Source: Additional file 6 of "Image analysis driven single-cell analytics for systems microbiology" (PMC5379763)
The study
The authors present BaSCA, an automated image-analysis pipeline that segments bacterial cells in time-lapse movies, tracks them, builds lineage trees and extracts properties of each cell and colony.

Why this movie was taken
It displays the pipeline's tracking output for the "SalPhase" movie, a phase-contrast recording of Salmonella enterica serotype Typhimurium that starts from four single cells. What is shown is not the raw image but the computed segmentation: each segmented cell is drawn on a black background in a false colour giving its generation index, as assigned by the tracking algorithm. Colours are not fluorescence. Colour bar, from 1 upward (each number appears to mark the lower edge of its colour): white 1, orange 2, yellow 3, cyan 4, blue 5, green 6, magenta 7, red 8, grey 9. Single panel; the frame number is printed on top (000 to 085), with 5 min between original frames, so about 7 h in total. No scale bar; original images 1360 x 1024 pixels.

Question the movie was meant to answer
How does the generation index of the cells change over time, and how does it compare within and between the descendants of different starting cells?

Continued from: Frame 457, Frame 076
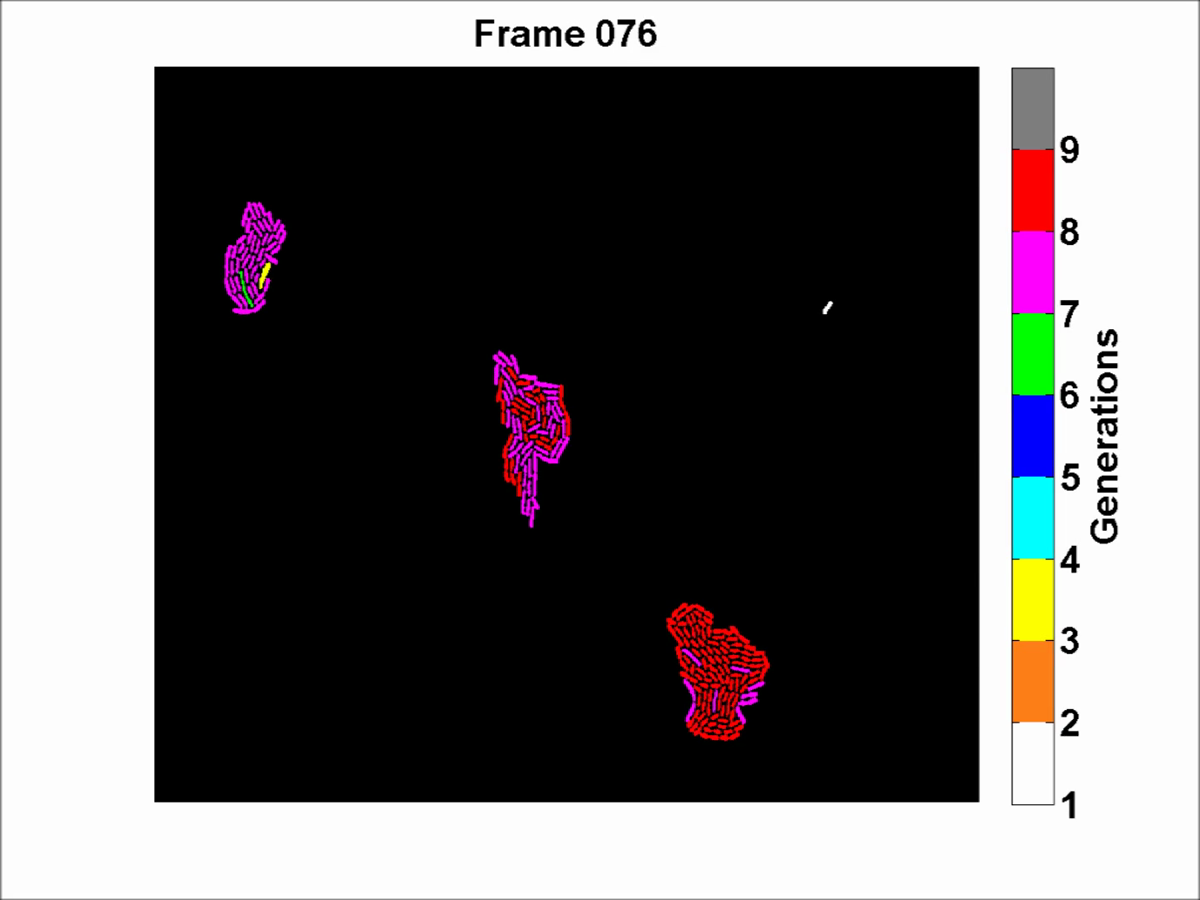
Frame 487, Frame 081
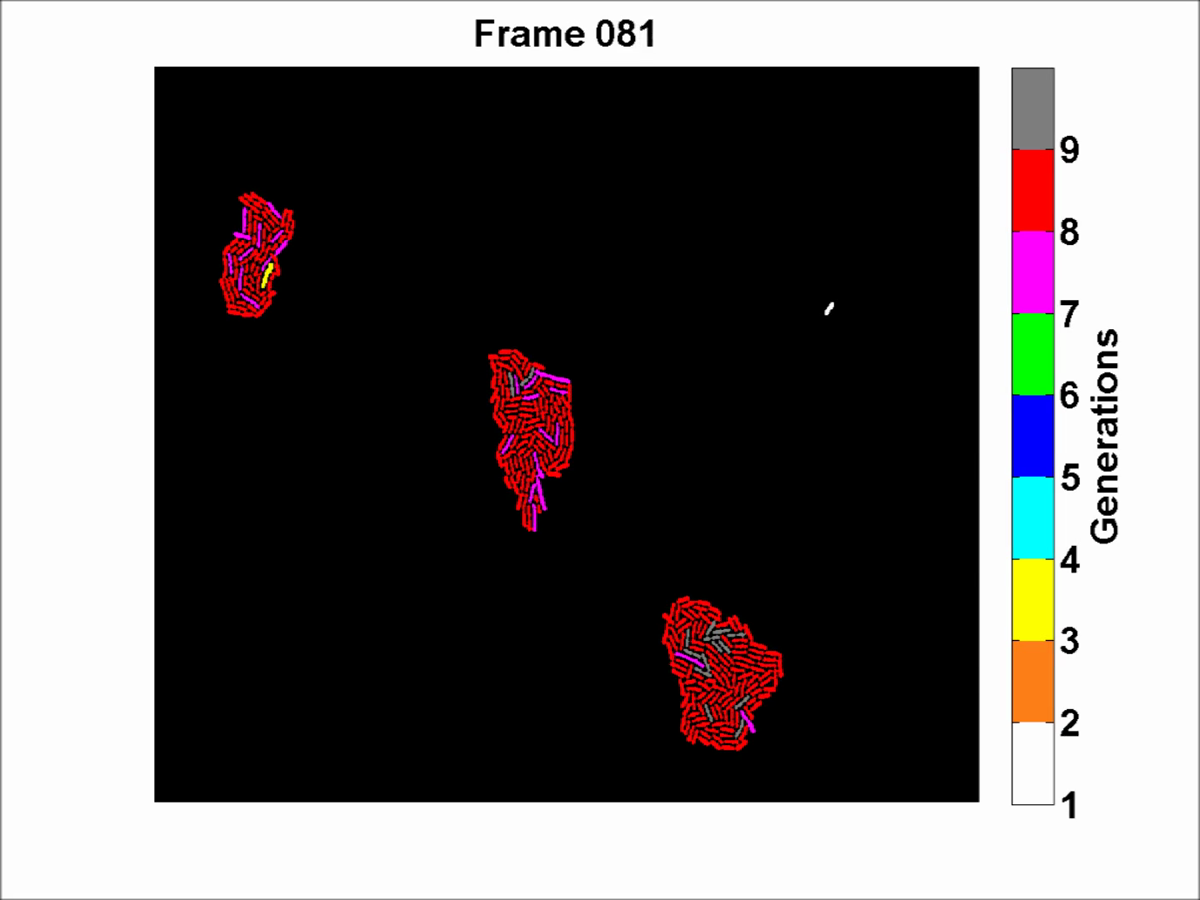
All three active families recover from the growth pause: in the raw recording their colonies again gain about 6–8% in area every 5 minutes from 390 minutes, the largest as fast as the smallest, so crowding was not what had held them back. The upper-left family makes the largest step: its last generation 6 cells divide, generation 8 appears around 390 minutes, and most cells belong to it by 405. Most of its generation 7 cells were born just before the pause, so they probably had to wait for growth to resume before dividing together. It remains about 30 minutes behind the lower-right family.

The central family is first to generation 9, by 395 minutes, with the lower-right family following by 400. Only a few fast central branches are this far ahead; the bulk entered generation 8 about 20 minutes after the lower-right family, and long generation 7 cells persist at its upper corner and tail.

In the lower-right family, a long interior generation 7 cell stays undivided beside generation 9 cells. Shared surroundings alone therefore do not set timing; delayed septation or a tracking error could. Growth fills its waist and closes gaps in the central colony.

The generation 3 cell and the upper-right founder remain undivided.

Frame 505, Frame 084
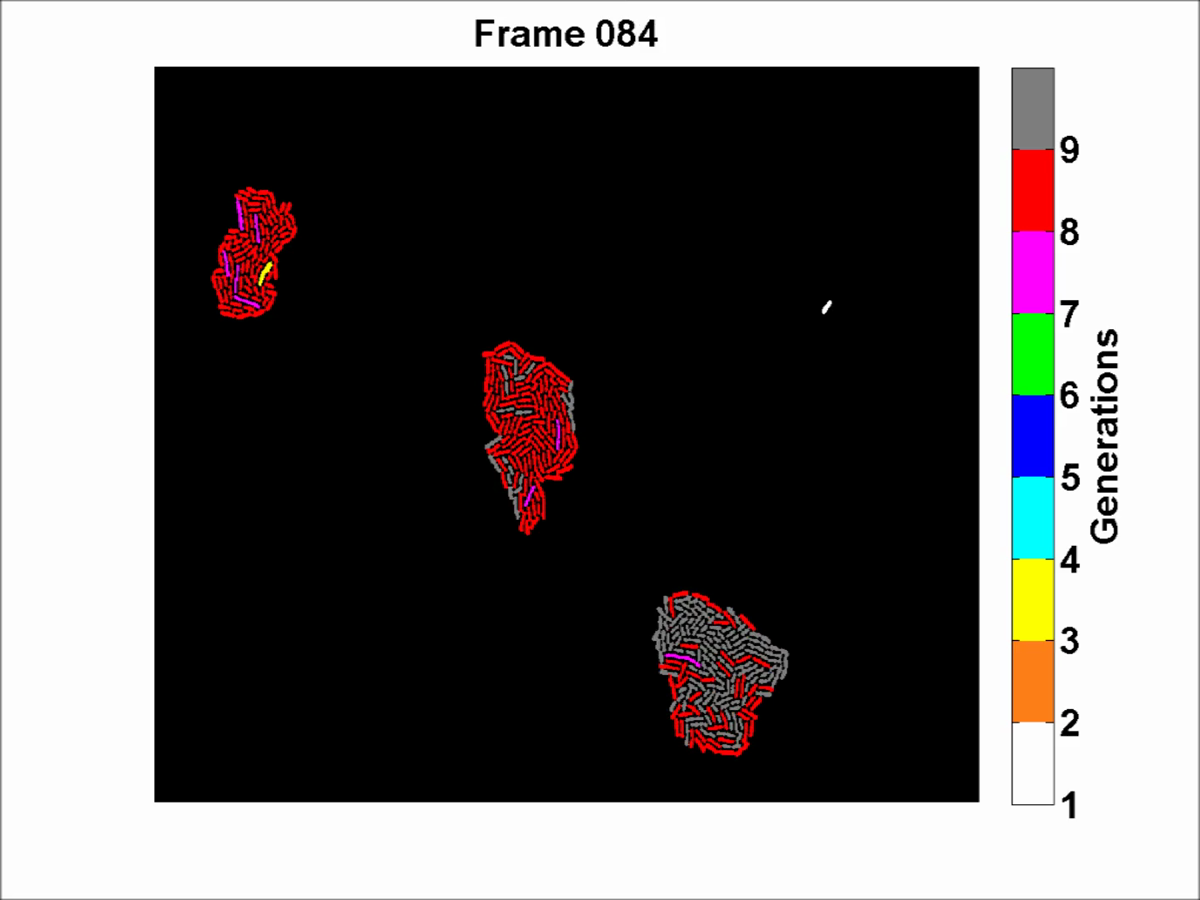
The lower-right family makes the biggest advance, passing through half a division round in 15 minutes. Generation 9 grows from scattered interior cells at 405 minutes to more than half of the colony by 420. Remaining generation 8 cells are mainly along the lower and outer margins, with some inside. Since sisters and cousins stay near each other, this patchiness probably reflects shared birth timing more than position. The half-way point of this wave comes about 53 minutes after that of the last one, against 43–48 for the three before. The extra wait fits the growth pause at 355–385 minutes, which lengthened the time these cells needed to reach division size, rather than lasting slowing. One long generation 7 cell still has not divided.

The central family was first to generation 9, but only small groups have reached it, so its lead belongs to a few branches. Its long generation 7 cells at the upper corner divide by 415 minutes, and most in the tail by 420, so delayed septation was again temporary, unless septa were detected late.

The upper-left family clears about half its generation 7 cells and remains mostly generation 8. Its generation 3 cell and the upper-right founder do not change.

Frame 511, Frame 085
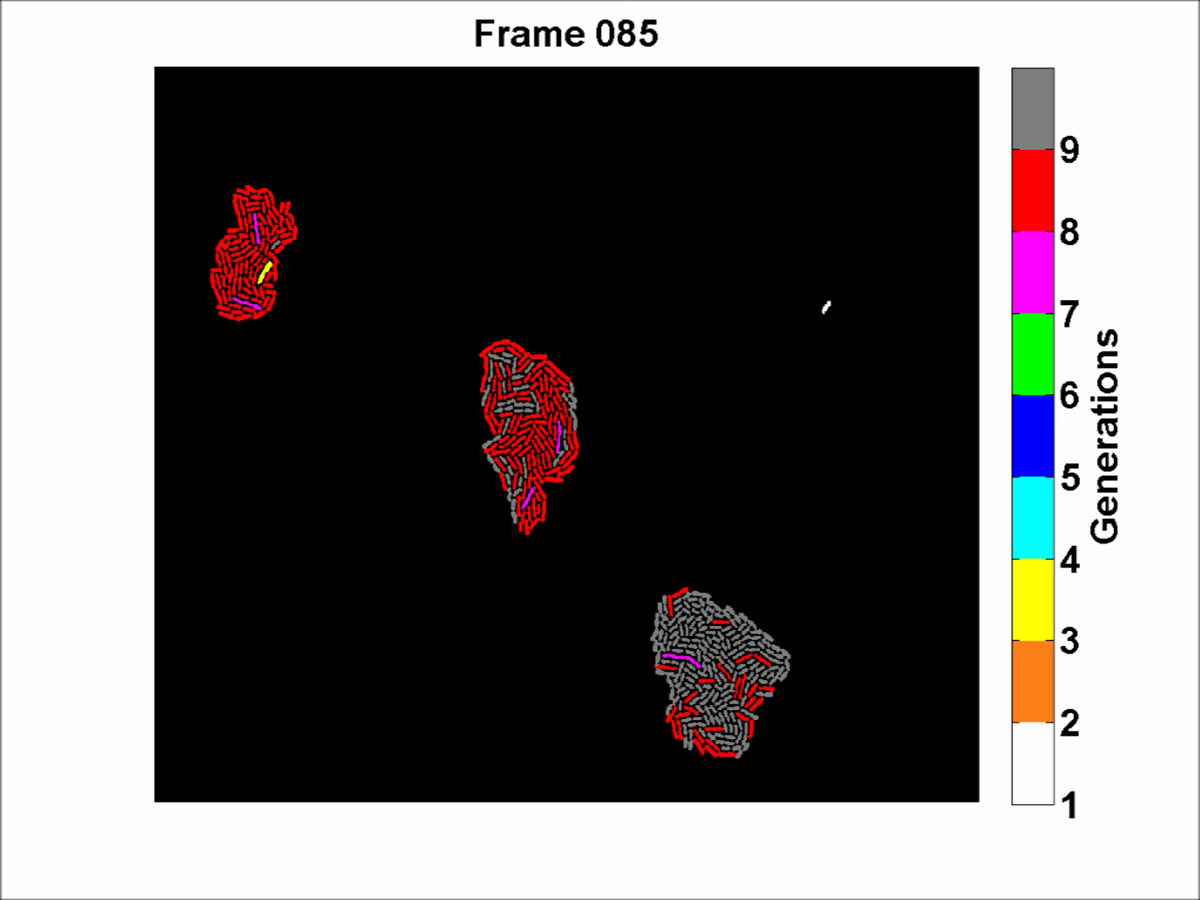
The lower-right family carries its ninth-generation wave to about three-quarters of its cell area: in five minutes many remaining generation 8 cells divide, including most along its outer upper margin. Position there delayed division briefly at most, supporting shared birth timing over a lasting edge effect. Its generation 7 cell, still growing to judge by its length, remains an undivided filament among much shorter relatives. The raw phase recording shows no clear gap along it, so septation, more than its detection, is probably failing locally.

In the central family, generation 9 expands mainly beside existing patches, as expected if nearby close relatives divide together; two long generation 7 cells remain. The upper-left family loses most of its generation 7 cells, and its first generation 9 cells appear about 25 minutes after the lower-right family's, the same delay it has carried for hours.

The generation 3 cell and upper-right founder end unchanged. Over seven hours, active families thus reach similar generations despite unequal starts, while single lineages within them differ by several generations if tracking is correct.

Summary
Each *Salmonella* rod elongates, divides and passes a generation index one higher to its daughters, which stay beside it and build a colony. Four founders began at generation 1. Three lengthened within the first hour and divided at 95–100 minutes (lower-right), 115–120 (upper-left) and 135–140 (central), consistent with unequal lag. The fourth showed no sustained growth and never divided in 425 minutes. The active families then cycled faster: the lower-right family entered generations 6, 7, 8 and 9 at about 265, 305, 350 and 400 minutes, in partly synchronous waves. Similar growth rates and division sizes could keep relatives in step without signalling. At about 355–385 minutes growth dipped in all three colonies at once, while division continued, then recovered. Elongating cells slid, wedged and buckled as chains became packed patches. Some central cells grew long before dividing, then caught up through closely spaced divisions. By 425 minutes the lower-right family was mostly generation 9 and the other two mostly generation 8, with scattered stragglers. Outlines cannot reveal septa, DNA or viability; the raw phase recording shows constrictions.

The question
The movie answers this largely. The index rises slowly at first, then about every 43–48 minutes in the lower-right family and 53 for its last round, which spans the growth dip. Between families, early differences persist without widening in generation: from generation 4 onward the upper-left family reaches each one about 25–33 minutes after the lower-right, and the central one about 12–24 minutes after. At frame 057 the lower-right is mostly generation 6, the upper-left mostly 5 and the central spans 4–6; at frame 081 all three are mostly 8; at frame 085 the lower-right leads again. In colony area, however, the lower-right's lead over the upper-left grows from about 1.3-fold at 120 minutes to about 2-fold. Part of this fits the arrest of one of the upper-left family's four third-generation cells, a loss that an index of the dividing cells does not show. The upper-right founder stays at 1 throughout. Within families, most cells span two or three adjacent generations, except that generation 3 cell among generation 7–9 relatives (frame 085). The ordering is clear; exact spreads depend on tracking and 5-minute sampling, and three dividing founders are few.

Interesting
1. All three colonies drop from roughly 6–9% to 1–2% area growth per 5 minutes at about 355–365 minutes and recover by 390. I am confident of the dip: focus did not change and cells were shorter after dividing. The cause is unknown; a brief cooling would fit. A temperature log, or a deliberate shift, would test this.

2. Long central cells keep growing, then divide in rapid succession: a generation 5 filament and its daughters complete two rounds by 370 minutes. The raw recording shows no clear gap along the filament until about 345, so septation really lags behind growth, with fair confidence. Whether chromosome copying runs ahead is a guess; FtsZ and nucleoid reporters would decide. The lower-right generation 7 filament, undivided at 425 minutes, is a useful comparison.

3. Two cells stop proliferating: the upper-right founder and the thick upper-left generation 3 cell, whose relatives beside it divide, so shared surroundings alone do not explain it. In the raw recording the latter is a single wide rod, not two merged cells, so I favour arrest. Both stay phase-dark and intact, which argues against lysis but not death. In another *Salmonella* movie from this group, two of twelve founders also never grew (PMC8557071). A viability stain, stress reporters and fresh medium would separate dormancy, damage and death.

